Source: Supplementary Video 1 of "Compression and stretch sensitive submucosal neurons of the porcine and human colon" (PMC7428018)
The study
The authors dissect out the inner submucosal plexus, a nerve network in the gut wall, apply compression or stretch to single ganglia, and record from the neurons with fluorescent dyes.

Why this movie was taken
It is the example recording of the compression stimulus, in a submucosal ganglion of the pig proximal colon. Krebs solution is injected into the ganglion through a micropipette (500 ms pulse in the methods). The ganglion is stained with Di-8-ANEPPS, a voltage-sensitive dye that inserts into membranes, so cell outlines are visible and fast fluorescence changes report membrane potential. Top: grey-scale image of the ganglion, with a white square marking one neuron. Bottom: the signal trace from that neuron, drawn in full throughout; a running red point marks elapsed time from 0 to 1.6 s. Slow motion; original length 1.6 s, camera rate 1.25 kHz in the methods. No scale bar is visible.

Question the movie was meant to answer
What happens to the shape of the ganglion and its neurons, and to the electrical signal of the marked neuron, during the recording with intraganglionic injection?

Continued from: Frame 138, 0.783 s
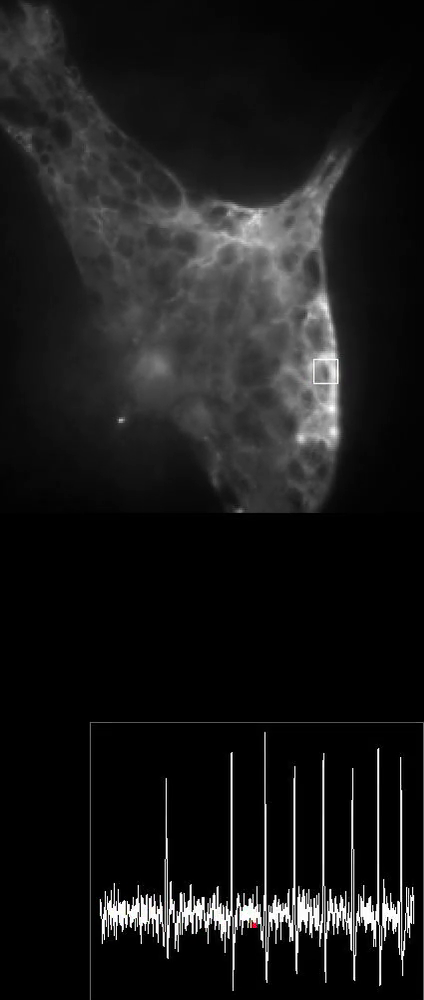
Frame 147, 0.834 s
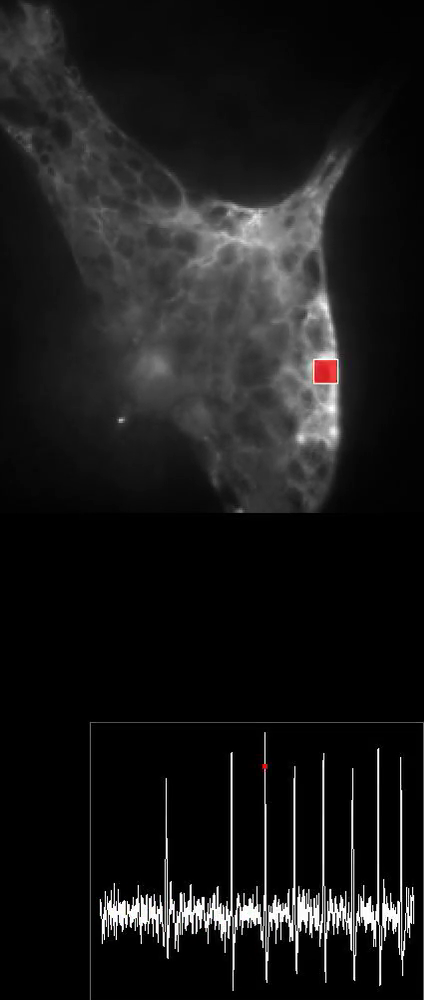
The marked neuron fires the second action potential of its train, about 0.17 s after the first. Its Di-8-ANEPPS signal rises slightly above the mean by 0.800 s, sinks to roughly a tenth of spike height below it by 0.823 s, then reaches about four-fifths of spike height by 0.834 s. No depolarising ramp is resolved, so sodium channels again probably open abruptly from near rest.

The signal has now been low before all three spikes. That consistency favours filtering, which can put a dip on both sides of a spike, over inhibitory input.

This is the longest gap in the train; the full trace shows later gaps shortening to about 0.12 s. The drive is therefore probably sustained or growing rather than adapting, although the ganglion's fast recoil is already over and its cells only creep back. Firing thus continues after the abrupt movement has passed. The recoil may have started a lasting depolarisation, or remaining strain, continuing synaptic input or intrinsic excitability may carry the train.

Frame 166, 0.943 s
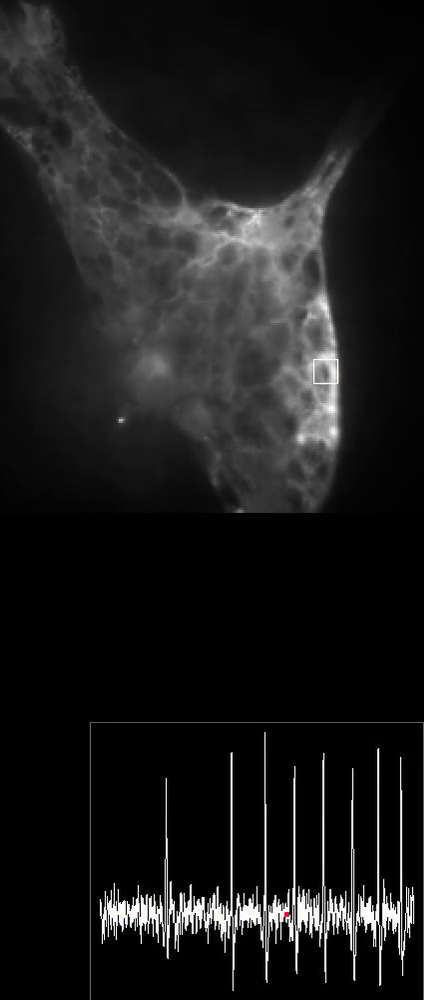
The marked neuron repolarises after the second spike of its train and returns to rest, with the next spike still roughly 40 ms away. At 0.851 s, about 17 ms after the spike was seen rising, its Di-8-ANEPPS signal is still about a quarter of spike height below the mean. It has recovered by 0.869 s, then fluctuates within the noise and ends near the mean, with no resolvable climb toward threshold.

The undershoot therefore lasts roughly 20 to 30 ms, similar to the earlier ones. The full trace draws it no deeper than after the previous, slightly shorter spike, so its depth does not simply follow spike height. That gives little support to filtering alone, but noise blurs the comparison, and brief potassium-channel opening remains plausible.

The ganglion goes on relaxing slowly, and the dark profiles of the cells near the marked neuron have regained much of their earlier sharpness. Repeated firing thus continues while strain declines, which argues against a simple relation between the amount of deformation and the firing rate.

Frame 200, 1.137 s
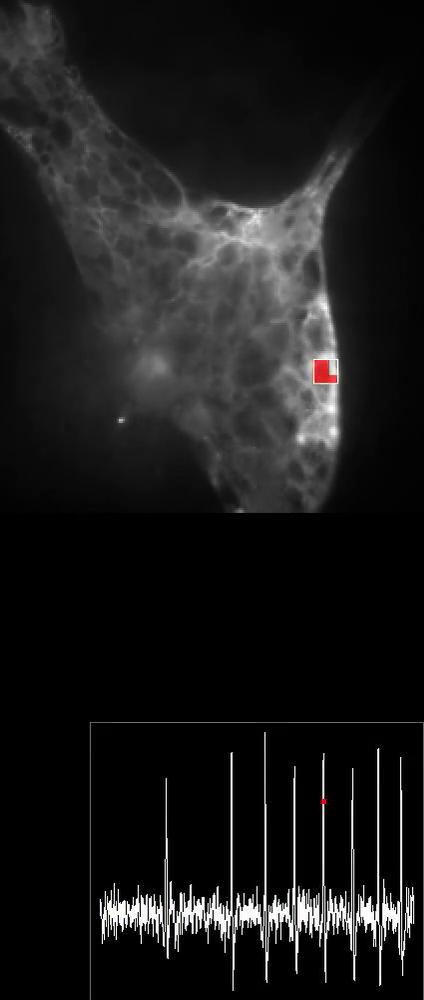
The marked neuron fires the third and fourth action potentials of its train. Di-8-ANEPPS reaches about nine-tenths of spike height at 0.977 s and seven-tenths at 1.137 s. In between, the signal starts about a twentieth of spike height low and returns toward the mean, a change too small to separate from noise and so no proof of a pacemaker ramp.

The gaps are now about 0.17, then 0.15 and 0.15 s, so firing holds near 6 to 7 Hz without adapting. Sustained depolarising drive, whether mechanical, synaptic or intrinsic, would explain this. The overlay fills only part of the square at the lower signal, which supports a per-pixel threshold rather than a change in the cell.

The ganglion is close to its resting form again, with small remaining shifts, largest in its upper middle, that shrink only slowly. No movement accompanies either spike. The train is therefore outlasting the visible recoil by several tenths of a second, which points to slow excitation, or to a mechanosensitive current that closes slowly, more than to ongoing movement.

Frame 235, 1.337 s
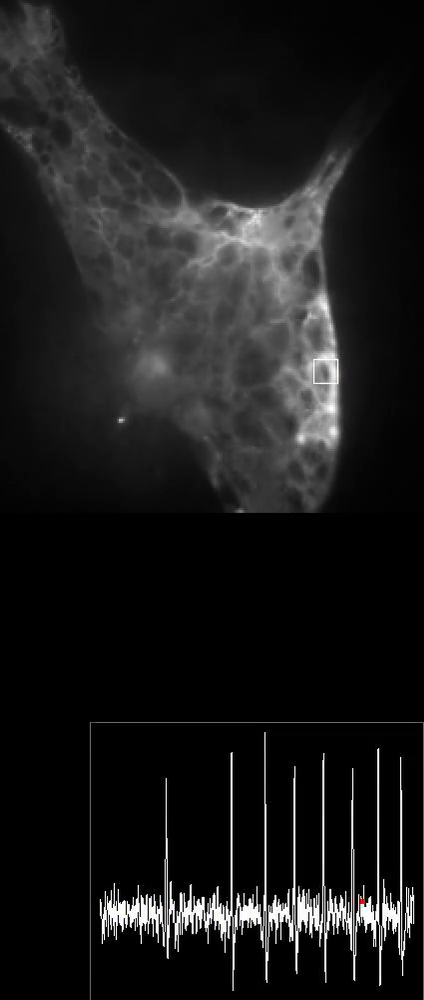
The marked neuron fires the fifth action potential of its train and returns to rest. The trace places this spike at about 1.29 s, roughly 0.15 s after the last, so the rhythm is holding at close to 7 Hz. The next two gaps narrow to about 0.13 and 0.12 s, which argues against adaptation. Between spikes, Di-8-ANEPPS starts slightly high at 1.171 s, returns to the mean and is a little low by 1.269 s. There is therefore no resolvable pacemaker climb toward threshold.

At 1.303 s the signal is less than a tenth of spike height low, so most of the undershoot is over within about 15 ms, consistent with brief potassium-channel opening or filtering.

The ganglion hardly moves over this interval. Its cells have returned nearly to their resting places, and the little displacement that remains is almost constant. The spike therefore needs no fresh movement. Slow synaptic excitation, intrinsic firing or a response to the small residual strain could sustain the train, and the movie cannot separate them.

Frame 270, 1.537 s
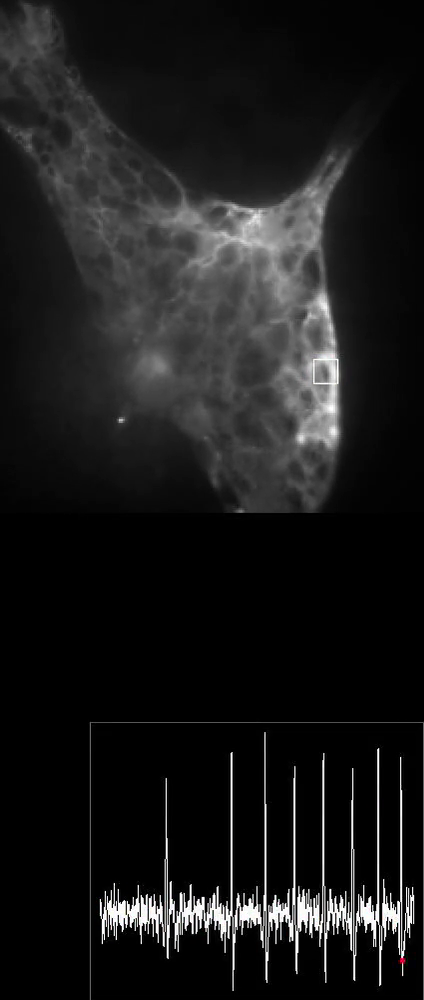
The marked neuron fires the sixth and seventh action potentials of its train, and its firing quickens. The trace places them at about 1.42 and 1.53 s, so the last two gaps shrink to about 0.13 and 0.12 s and the rate rises from about 6 Hz at the start of the train to over 8 Hz. Spike height varies without a steady decline, so sodium channels are probably recovering well between spikes. By 1.440 s the Di-8-ANEPPS signal is back near the mean and shows no resolvable climb before the next spike. At 1.537 s, only a few milliseconds after the last peak, it is already more than a quarter of spike height below the mean.

The ganglion stays almost still, with its small residual displacement fading a little further. Firing therefore speeds up while strain declines, so its rate follows neither the amount of deformation nor its speed. Building slow excitation or a weakening potassium current would fit better, but neither can be identified here.

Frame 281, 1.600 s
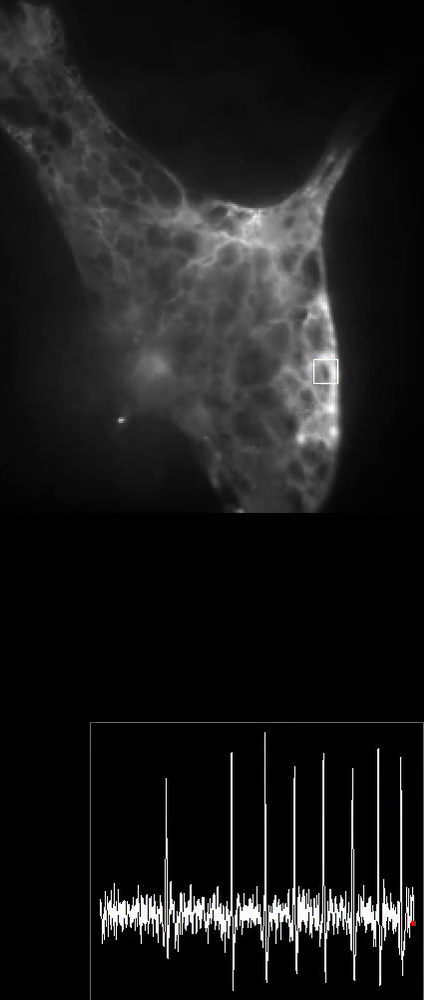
The marked neuron recovers from its last action potential and is at rest when the recording ends. Its Di-8-ANEPPS signal is about a seventh of spike height low at 1.549 s and near the mean by 1.560 s. It then stays within the noise, so the undershoot again lasts roughly 20 to 30 ms. About 70 ms of silence follow the spike, less than the shortest gap in the train, so the movie does not show whether the train has stopped.

Over 1.6 s the neuron fired one spike as the ganglion was being deformed, none while the deformation was held, and then seven at about 6 to 8 Hz from the moment of fast recoil. This order fits a neuron that responds to changing strain, in both loading and unloading, with a train that then outlasts the movement. The unmarked injection time and the single trial leave cause unproven.

The ganglion ends close to its starting form but not identical to it. Cells in its upper middle keep about a third of their greatest shift and those at the end opposite the nerve strands about a seventh, probably because some of the injected fluid remains between the cells.

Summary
This submucosal ganglion is a cluster of neurons and glia whose network helps control secretion and local blood flow in the colon. Di-8-ANEPPS outlines its membranes and reports voltage in one neuron at its edge. From about 0.24 s the cells at the ganglion's end opposite the nerve strands shift inward, and over the next 0.25 s the deformation spreads past the marked neuron through most of the ganglion. It holds until about 0.62 s, recoils quickly for about 0.1 s and then relaxes slowly. The outline changes little; cells move by up to about a fifth of a small cell body's width.

The neuron was silent until about 0.34 s, fired one action potential during the loading, and stayed silent while the deformation was held. It fired seven more between about 0.67 and 1.53 s, starting some 40 ms into the recoil. The gaps shortened from about 0.17 to 0.12 s, so the rate rose from about 6 to over 8 Hz. Each spike rose abruptly without a resolvable ramp, and undershoots faded within about 30 ms. This fits sodium-channel opening followed by brief potassium-channel opening, although signal filtering could contribute to the undershoot. About 70 ms of silence ends the recording, too short to show that firing had stopped.

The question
The movie answers this for shape and for the electrical signal, but not for cause. The ganglion is at rest at 0.229 s, shifted at its far end by 0.291 s, deformed through most of its body by 0.571 s, recoiling at 0.646 s and nearly back at 1.600 s, with a small residual shift. The marked neuron is itself displaced only slightly; the strain is larger in its neighbours. One spike (0.337 s) falls in the loading phase, none in the held phase (0.571 s), and seven from the recoil onward (for example 0.834 s). This order fits a mechanosensitive neuron, but injection onset is not marked and there is no uninjected control, so the movie alone does not prove that deformation caused the firing.

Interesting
First, most of the firing follows unloading. The neuron gives one spike on compression and seven from the recoil onward. In culture, myenteric neurons can fire when a probe is withdrawn (PMC4569744), so a response to release is plausible; a delayed synaptic response to compression would look the same. I am sure of the order, but it rests on one trial. Loading and unloading separated by seconds, with and without synaptic blockers, would test this.

Second, the train accelerates while strain fades. Compression-sensitive enteric neurons usually adapt rapidly (PMC4602087), so slow excitation or a weakening potassium current may be at work. I am fairly sure of the trend, but it rests on six gaps in one neuron. Longer recordings with measured pressure would show whether it continues.

Third, strain starts at one end of the ganglion and reaches the marked neuron's surroundings tens of milliseconds later, and the first spike comes when displacement there is still small. Neurites in the part already moving may sense the load. My confidence is low, because movement out of focus cannot be measured. Deforming a neurite and the cell body separately would help.

